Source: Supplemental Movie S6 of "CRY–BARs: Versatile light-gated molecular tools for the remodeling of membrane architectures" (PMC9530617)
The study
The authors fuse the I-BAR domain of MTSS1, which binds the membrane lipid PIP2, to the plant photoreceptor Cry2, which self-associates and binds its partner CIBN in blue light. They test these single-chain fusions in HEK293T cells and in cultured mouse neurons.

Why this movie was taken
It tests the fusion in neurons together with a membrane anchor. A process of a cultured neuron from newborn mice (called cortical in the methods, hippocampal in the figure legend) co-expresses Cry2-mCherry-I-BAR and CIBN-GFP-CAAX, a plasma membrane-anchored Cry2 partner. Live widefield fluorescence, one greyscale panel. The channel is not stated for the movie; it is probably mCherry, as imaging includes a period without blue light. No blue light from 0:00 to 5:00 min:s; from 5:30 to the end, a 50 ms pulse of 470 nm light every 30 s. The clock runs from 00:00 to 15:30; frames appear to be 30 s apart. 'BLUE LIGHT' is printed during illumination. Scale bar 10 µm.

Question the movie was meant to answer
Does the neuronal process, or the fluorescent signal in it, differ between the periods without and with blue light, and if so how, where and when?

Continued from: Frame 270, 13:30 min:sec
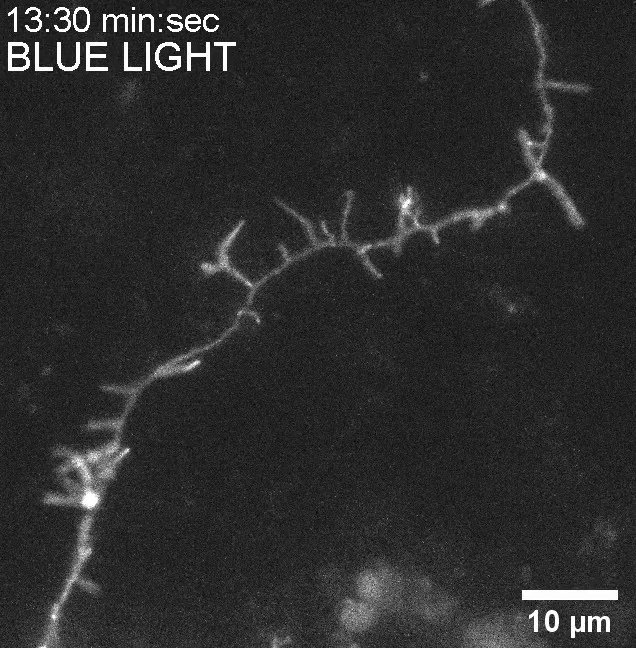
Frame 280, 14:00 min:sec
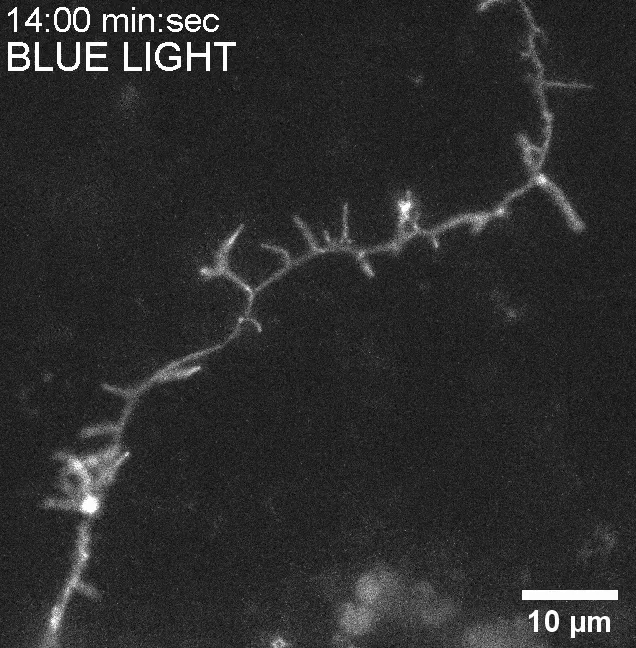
The neuron lets its recent filopodia shrink and starts another beside them, so individual protrusions are exchanged while their number outside the fan stays as high as at any time in the movie, near 20. The filopodium that had reached about 6 µm shortens to roughly 4 µm in 30 s. The one nearest the ragged protrusion loses its thickened tip and about 1 µm, and the protrusion opposite them also shortens slightly. Meanwhile, the stub next to the branched filopodium extends into a curved filopodium of about 3.5 µm. Bundle polymerisation probably outpaces retrograde flow there as the balance reverses in its neighbours. If I-BAR domains are being recruited to the membrane, they are not holding individual filopodia out, though they could still favour new ones.

The ragged protrusion keeps its bright tip with little change. Near the fan, one side filopodium lengthens slightly, and beyond the branch point the shaft gains short spurs. The shaft between the fan and the branched filopodium continues to bow, now by more than 2 µm. The fan's large bright spot persists without process-wide clustering of the fusion.

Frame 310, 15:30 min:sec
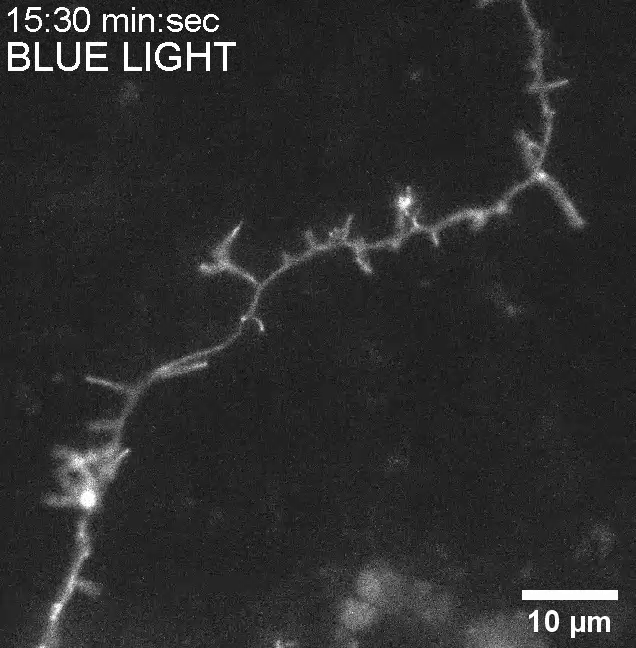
The neuron withdraws many of its recent filopodia as the movie ends, though not back to the dark level: about 16 remain outside the fan, against 8 to 12 before light. Between the branched filopodium and the ragged protrusion, the curved filopodium collapses to a knob by 14:30 and its neighbour halves. The one nearest the ragged protrusion regrows to nearly 5 µm by 14:30, then drops to about 2.5 µm. Beyond the branch point, a filopodium shortens from 5 to 3 µm. Retrograde flow and bundle disassembly probably now outpace polymerisation along this stretch. Near the fan, by contrast, a side filopodium grows from about 3 to 5 µm with a dip at 15:00, and a lower rib extends by about 2 µm and retracts within 30 s, as ribs did in the dark.

The branched filopodium and curled hook persist, and the shaft beside the hook has now bowed nearly 3 µm from its starting line. The enlarged spot in the fan and the bright tip of the ragged protrusion remain, but the fusion never clusters process-wide. The process therefore ends with more filopodia and a bowed shaft, but both could be slow changes unrelated to light, and recruitment to the membrane would escape widefield.

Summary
The neuron remodels its side protrusions throughout. Probably, branched actin fills veils, bundled actin extends filopodia, and retrograde flow with disassembly withdraws them. In the dark (00:00–05:00), a shaft veil collapses within 30 s, fan ribs swing by about 2 µm, and the long branched filopodia persist. From about 02:30, still in the dark, filopodia become more numerous and the shaft beyond the branch point buckles into a zigzag.

Under light (from 05:30) the gain continues. A filopodium near the fan exceeds 7 µm at 11:00, a burst follows by 12:30, and much of it shortens by 15:30. From about 07:00 the shaft between the fan and the branched filopodium bows sideways. The fusion, probably the mCherry signal, gathers into a fan spot whose core enlarges around 05:00–05:30 and merges with its neighbour by 12:30, and into the tip of the ragged protrusion by 09:00.

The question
Partly. Filopodia outside the fan number 8–9 up to 02:00, about 12 at 04:00–05:00, 17 at 06:00, about 20 at 14:00 and 16 at the end. The light period thus has more, along the shaft, near the fan and beyond the branch point. This would fit light-recruited I-BAR promoting protrusion, but the rise began in the dark, individual filopodia still retract, and one process without a light-only or unfused control cannot establish cause. The bow appears only under light, with the same caveat.

The fusion does not break into puncta: its graininess along the process stays level. In the study's movie of the same fusion without the anchor, graininess rises about twofold and puncta line the neuronal processes within about a minute of the first pulse. Probably, binding to membrane-anchored CIBN competes with or disperses Cry2 clustering. Membrane recruitment itself is not resolved. Several filopodia look up to twice as wide by the end, but their peak signal falls and out-of-focus debris sharpens meanwhile, so a focus shift explains this at least as well as swelling.

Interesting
1. The shaft between the fan and the branched filopodium holds its line until about 06:30, then bows steadily by nearly 3 µm. Over the movie, the roots of the branched filopodium and its opposite partner separate gradually, from about 1 to more than 3 µm, so they are probably carried apart with the shaft rather than replaced. The displacement is fairly certain. Lost axial tension or pulling by adhesions could cause it, and the earlier zigzag shows that the process can buckle without light. Image microtubules and adhesions, and compare dark-only and myosin-inhibited processes.

2. The absence of puncta is unexpected, because in COS7 cells recruitment to membrane-bound CIB1 strongly enhances Cry2 clustering (PMC5601944). Abundant CIBN, or I-BAR already spread on PIP2, may keep the fusion dispersed here. The contrast with the anchor-free movie is clear, its cause is a guess. Vary CIBN dose and use a clustering-deficient Cry2.

3. The fusion gathers in the fan and in the ragged protrusion, both sites of repeated veil turnover. Collapsing veils may concentrate PIP2-rich membrane, or Cry2 may cluster there. The bright sites are clear, their nature is not. Compare a PIP2 sensor and a membrane dye, and test mobility by photobleaching.

